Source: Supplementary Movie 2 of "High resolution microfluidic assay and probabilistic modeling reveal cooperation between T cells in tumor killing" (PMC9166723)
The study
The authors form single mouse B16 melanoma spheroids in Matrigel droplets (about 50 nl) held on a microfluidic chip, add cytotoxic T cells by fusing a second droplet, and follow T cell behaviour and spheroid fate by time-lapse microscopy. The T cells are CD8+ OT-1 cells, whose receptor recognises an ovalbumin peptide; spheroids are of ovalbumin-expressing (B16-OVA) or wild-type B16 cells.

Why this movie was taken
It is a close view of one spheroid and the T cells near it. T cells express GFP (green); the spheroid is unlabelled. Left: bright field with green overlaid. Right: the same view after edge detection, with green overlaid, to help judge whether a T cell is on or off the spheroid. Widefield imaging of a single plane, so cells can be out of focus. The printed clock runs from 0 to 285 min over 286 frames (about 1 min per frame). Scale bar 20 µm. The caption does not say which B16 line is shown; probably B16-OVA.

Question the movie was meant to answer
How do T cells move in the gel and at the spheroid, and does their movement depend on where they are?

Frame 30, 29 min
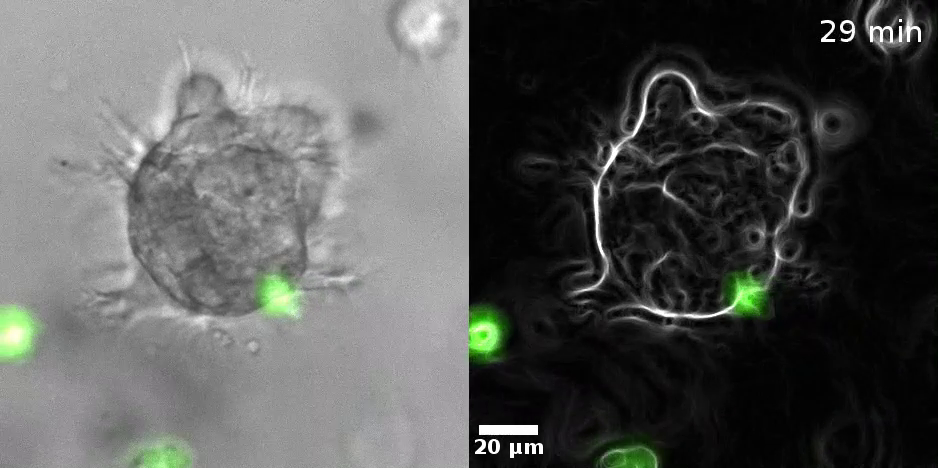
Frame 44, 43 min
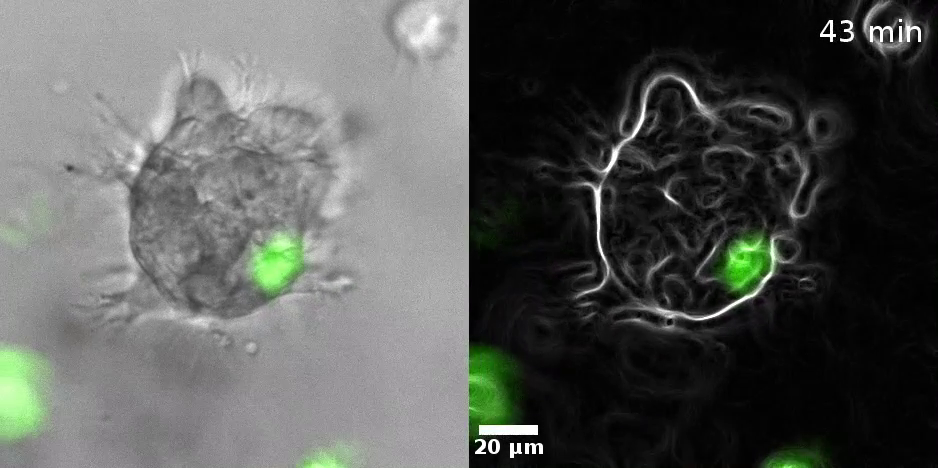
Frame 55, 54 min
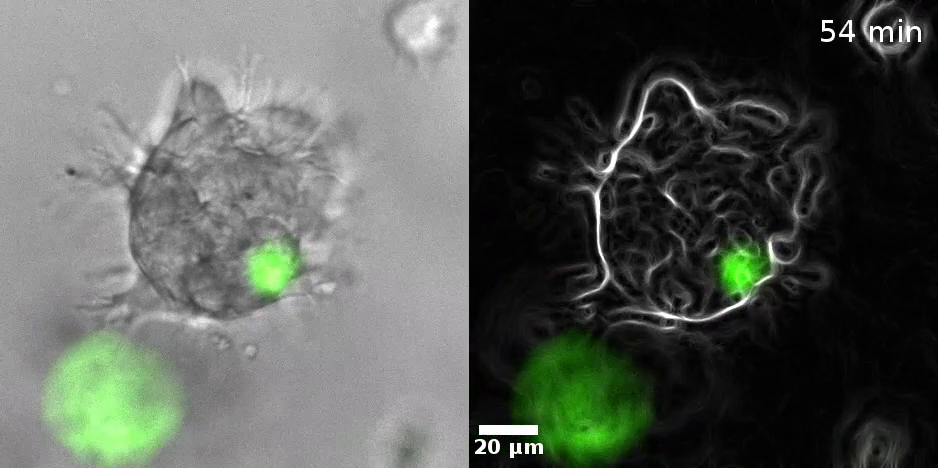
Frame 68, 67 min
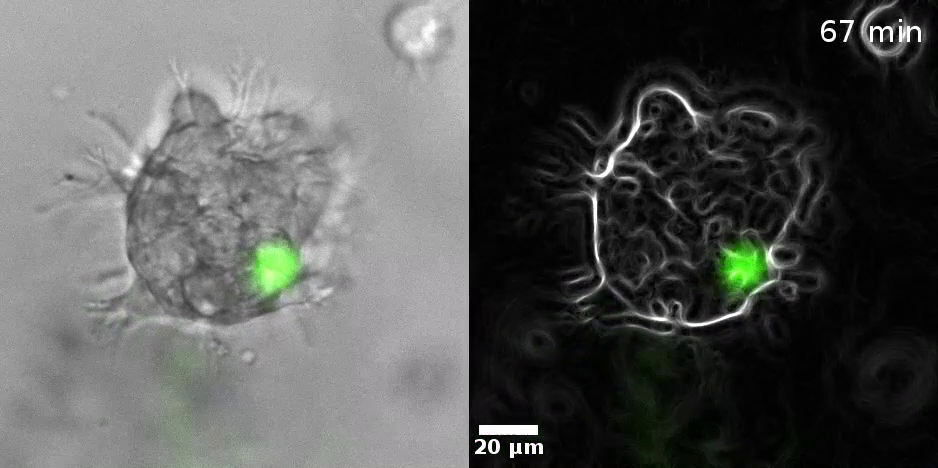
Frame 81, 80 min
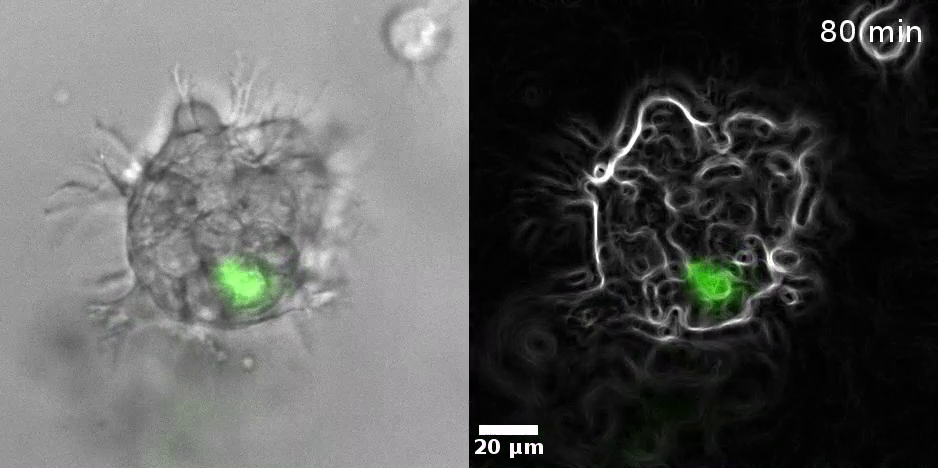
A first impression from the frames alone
Several T cells use the same tangential corridor past the spheroid, in both directions. Seen: a T cell travels along this flank at about 29-40 min, a second follows a similar strip in the same direction at about 122-138 min, and a third runs the other way along it at about 154-176 min. All three keep beyond or at the tips of the melanoma processes, and none turns straight into the nearby edge. Inference: the matrix there may hold a preferred path, such as fibres aligned or densified by spheroid pulling, a channel opened by earlier T cells, or guidance by process tips. The notes treat each pass separately and do not discuss a shared lane. The narrow visible gel strip may exaggerate the effect.

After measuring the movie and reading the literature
T cells pass the spheroid, no shared lane shown
Four T cells in one movie drift past the same side of a tumour ball, but once image drift is removed the three paths first singled out lie on average about 11-13 micrometres apart, no closer than chance, so a shared track in the gel is not shown, although so few cells cannot exclude a loose one.

Limits first: there are only four passes in one movie, the matrix and depth were not imaged, and the path test is weak for loose lanes: it finds a lane of 4 µm scatter in only 29% of simulated cases. I can say that a shared lane is not shown, not that it is excluded.

T cells can be steered by matrix: in ovarian tumour slices they run parallel to the edge where collagen rings surround the tumour. The first reader suspected the same on the left flank of a melanoma spheroid in Matrigel.

The passes exist. T cells go up the strip at frames 30-43 and 118-142, and one comes down at 144-177; a fourth crosses its lower part at 105-113. They are roughly 20-35 µm from the edge, the third as near as about 9 µm.

Sharing is not supported. The field drifts about 9 µm between passes, and a free cell and debris agree. After correction none of 5 testable pairs is closer than chance (P 0.17-0.92). The second cell crosses the first one's line; the third lies about 12-13 µm from both. A near-identical copy is detected (P=0.005). Against this, the first two paths are borderline without drift correction (P 0.07-0.10); I prefer the corrected value because a lane in gel would move with it. Focus also differs: the first cell is a spreading bright-core disc, the second sharp, the third dark-core and blurred. That suggests different depths, uncalibrated.

Two of the three do not stay clear of the processes in projection, and a later cell moves from the same strip into the nearby edge at 207-213.

Motion is more along the edge than across it in 4 of 4 (63-88% of squared displacement, 50% isotropic). A simulated walker in the same crop rarely gives that (P=0.03), which goes against my reading, but the tracks were picked for it and the simulation was not fitted. In wide-field Movie 3, motion 15-40 µm from the edge has no such bias for B16-OVA (24 tracks) or wild type (14 tracks), from crude automatic tracks in one droplet each.

The paper reports gel motility unchanged by a spheroid and first contacts consistent with random search; in Fig. 3a only the latest points depart. Fig. 2f plots a part-circumferential pass, undiscussed. I found no lane mentioned; Methods were not fully read.

Most likely, independent wanderers look aligned because the crop leaves only a narrow strip. The cause is inferred. Deflection by process tips or weak matrix guidance remains possible.

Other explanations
1) Aligned or densified matrix track, about 7%. For: tangential share 0.63-0.88 in 4 of 4, low power of my test. Against: no common path, differing focus, no bias in Movie 3. Matrix not imaged. 2) Channel left by an earlier T cell, about 3%. Against: T2 crosses T1's line rather than following it; the closest pair, T4-T1 (6.1 µm), has P 0.17-0.23 and differing focus. 3) Deflection by melanoma process tips, about 8%. For: 2 of 4 cells come to processes in projection and T2 swings outward after them. Against: a later cell enters past the same processes. 4) Chemical repulsion or retention at the spheroid: no evidence either way, about 2%.

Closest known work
PMC4600956 (opened), nearest: in human ovarian tumour slices CD8 T cells move parallel to the tumour edge where dense collagen rings surround islets, randomly elsewhere, and some shuttle back and forth in conduits. Same: edge-parallel and two-way motion. Differs: imaged collagen and many cells; here Matrigel, no matrix image, four cells, no shared path. PMC13639077 (opened): collagen 'highways' carry T cells past carcinoma in pancreatic tumour slices. PMC8344977 (abstract only): collagen organisation does not change T-cell migration orientation in human pancreatic cancer. PMC9166723 (source, opened): random gel migration. Nothing is left as new.

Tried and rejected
Texture outline merged T cells and processes with the spheroid (false 0 µm distances); replaced with outlines from clean frames. Lane-overlap test: negative after drift correction, borderline for T1-T2 without it, low power for loose lanes. Movie 3 orientation test: no bias at 15-40 µm; it did detect tangential motion at 70-110 µm in the OVA droplet (0.25, CI 0.10-0.40) but not in WT. Crop simulation: P=0.03 for tangentiality against my reading, weakened by selection and assumed parameters. Not possible here: true 3D position, matrix imaging, more cells.

